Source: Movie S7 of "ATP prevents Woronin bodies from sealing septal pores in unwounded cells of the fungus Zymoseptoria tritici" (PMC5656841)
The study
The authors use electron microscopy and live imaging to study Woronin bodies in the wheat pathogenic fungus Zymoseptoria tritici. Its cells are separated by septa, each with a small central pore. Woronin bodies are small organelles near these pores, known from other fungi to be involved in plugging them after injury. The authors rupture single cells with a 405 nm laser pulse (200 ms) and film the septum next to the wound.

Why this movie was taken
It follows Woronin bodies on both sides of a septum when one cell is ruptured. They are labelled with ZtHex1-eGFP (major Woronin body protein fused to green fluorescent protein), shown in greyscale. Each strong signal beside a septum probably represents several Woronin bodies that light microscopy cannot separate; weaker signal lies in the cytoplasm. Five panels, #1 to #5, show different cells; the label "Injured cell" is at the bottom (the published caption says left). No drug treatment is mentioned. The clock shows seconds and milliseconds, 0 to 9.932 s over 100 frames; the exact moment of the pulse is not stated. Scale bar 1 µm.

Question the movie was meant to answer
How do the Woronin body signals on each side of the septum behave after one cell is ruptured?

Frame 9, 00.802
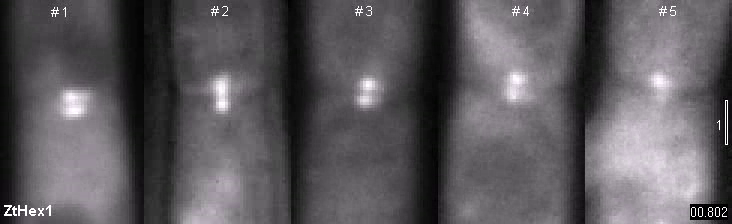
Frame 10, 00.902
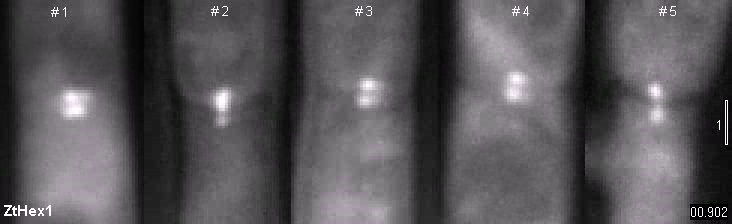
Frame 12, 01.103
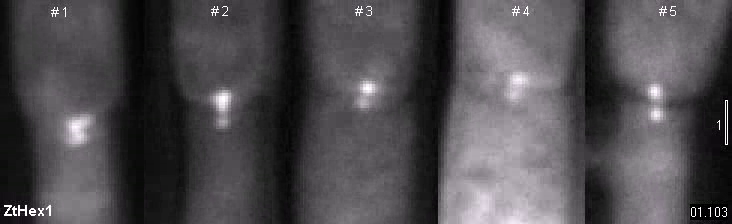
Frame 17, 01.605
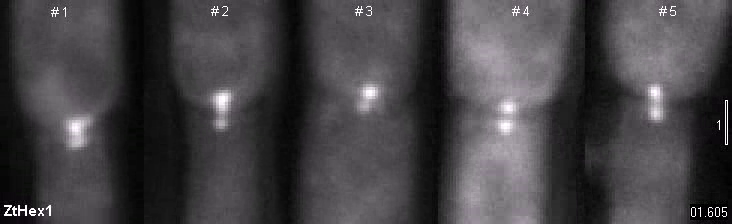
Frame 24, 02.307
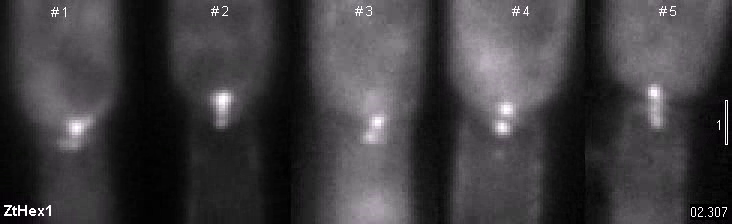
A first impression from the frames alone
The two ZtHex1 clusters draw together during a partial leak, about 1.2 s before the cell bursts. In frames 1 to 10 the two clusters are equally bright and about 0.36 µm apart. After the first disturbance the injured-side cluster fades, and by frame 23 the spacing is only about 0.26 µm (my estimate from the close-ups). The neighbour's cluster moves about 0.25 µm toward the wound and the injured-side one only about 0.15 µm. The target cell is still at full width. Pure septal bulging should carry both clusters equally, so the extra 0.1 µm could be the neighbour's bodies closing on the pore under a small pressure difference. This would mean that pore approach can begin before rupture. After collapse the pair separates again. In #4 (about frames 12 to 15) the pair also looks merged before collapse, but glare hinders the reading there.

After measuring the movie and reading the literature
Fungal pore plugs shift before the cell collapses
When a laser wounds one fungal cell, the plug organelles in its neighbour shift 0.03 to 0.1 micrometre closer to the dividing wall a few tenths of a second before the wounded cell collapses, in all three filmed cells where the wall was labelled and the shift could be measured.

What drives the movement cannot be tested here, and plugging itself was not measured. What can be tested is order.

When a hyphal cell of Z. tritici is ruptured, the neighbour's Woronin bodies plug the septal pore and the septum bulges toward the wound. The first reader saw the two ZtHex1 clusters of panel #3 draw together before the target cell collapsed.

In #3 the interval is real: the injured cell keeps its width until frame 24. The injured-side spot halves in relative brightness by frame 12, and spacing shortens from 0.363 ± 0.004 to 0.311 µm, half the claimed amount. Simulated dimming does not produce it. The pair slants too, so #3 alone cannot exclude tilt. Panel #4 fades without shortening. "Before rupture" is a misreading: background outside the cell triples at frame 10, most simply the pulse or first leak. The right wording is after wounding, before collapse.

The requested septum label exists in S6 and S9, imaged simultaneously with ZtHex1. I compared each cluster with septum displacement at the pore. In 3 of 3 cells the neighbour's cluster outran the septum before collapse: by about 0.08-0.10 µm in S6, 0.03-0.06 in S9 top, and 0.04 in S9 bottom (one to two frames). In both S9 cells the injured-side cluster moved with the septum, so the pair shortened by about 2 px and widened again at collapse. This is the first reader's argument against pure bulging, and it holds.

Several measurements go the other way. Net shortening occurs in only 3 of 5 cells; in S6 the fitted spacing grows. The S6 overlay-green centroid does not show the shift clearly, and the S9 edge readout is noisy or unusable. After collapse the offset from the septum returns near its starting value in S9 top and part of the way in S9 bottom, so lasting seating is not shown. The fade occurs in 4 of 5 cells and recovers in some, but not in S9 top. All shifts are below optical resolution.

Leak-driven flow is a reasonable cause, but ATP-loss triggered movement would look alike. The paper already reports movement into the septum in 58 of 58 experiments and plots converging peaks within 1.2 s of wounding. I viewed Figures 1-3 and read the supplement text; none gives the order relative to collapse. What remains is a modest timing refinement in three cells of a known event.

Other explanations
1. Pure septal bulging: came out against in 3 of 3 labelled cells, by pore-column displacement.

2. Pair tilting: still open for S7 #3, which has no septum label and slants (about 25% there). It would need about 31 degrees. Three-dimensional imaging, which would settle it, does not exist here.

3. Fade-induced fitting bias: simulation finds none for S7 #3. S9 bottom shortens with no injured-side fade.

4. Bleaching or display scaling for the fade: the ratio recovers at collapse in S7 #3 (0.43 to about 0.85), #4 (0.62 to 1.09) and partly S6, against bleaching there. But it does not recover in S9 top (0.47 to 0.25, then 0.11), so a reversible fade is not general, and bleaching or loss is possible in S9 top.

5. Injured-side bodies moving into the pore (the paper's 12.3% class), about 20% in S7 #3: summed signal is nearly conserved at first while the upper spot brightens. Against: clipped upper spot, return at collapse; in S9 the injured-side cluster keeps its distance from the septum.

6. Active or ATP-loss triggered movement, about 25-30%: not separable here.

7. Approach before any wounding: below 5% for S6, S7 and S9, where movement begins with the disturbance; pulse times are unstated.

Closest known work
Nearest: PMC5656841 (the source, opened). Same: Woronin bodies move into the septum within about 1 s of wounding, converging peaks in Fig 3c. Left as new: only the order, approach before collapse, and that the neighbour's cluster outruns the septum (3 of 3 cells).

PMC5745230 (opened, passages): review; flow may account for about 85% of closures, active force for the rest. No collapse timing in the passages read.

PMC10023807 (opened, passages): A. oryzae plugging after hypotonic bursting, observed 2 min after flooding; cites reduced connectivity under cold or low pH. No sub-second sequence in those passages.

PMC5345055 (opened, passages): Lah/Spa10 tether in A. fumigatus; no matching dynamics found.

PMC5519613, PMC6972715: search abstracts only. PMC4135730: not available.

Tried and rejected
First fit started in the wrong place. Flank profiles could not place the septum in S7 #3. S7 #1 and #2 collapse within 1-3 frames of the disturbance; #1 fits hit the width limit and #5 fits jump from frame 6. S8 #1 fits unstable. Two S9 scripts failed before checks worked. S9 bottom cell widths and edges are unusable. Rejected: merging in #4; a spacing of 0.26 µm in #3; my earlier claim that the fade is generally reversible (S9 top does not recover, S9 bottom does not fade).

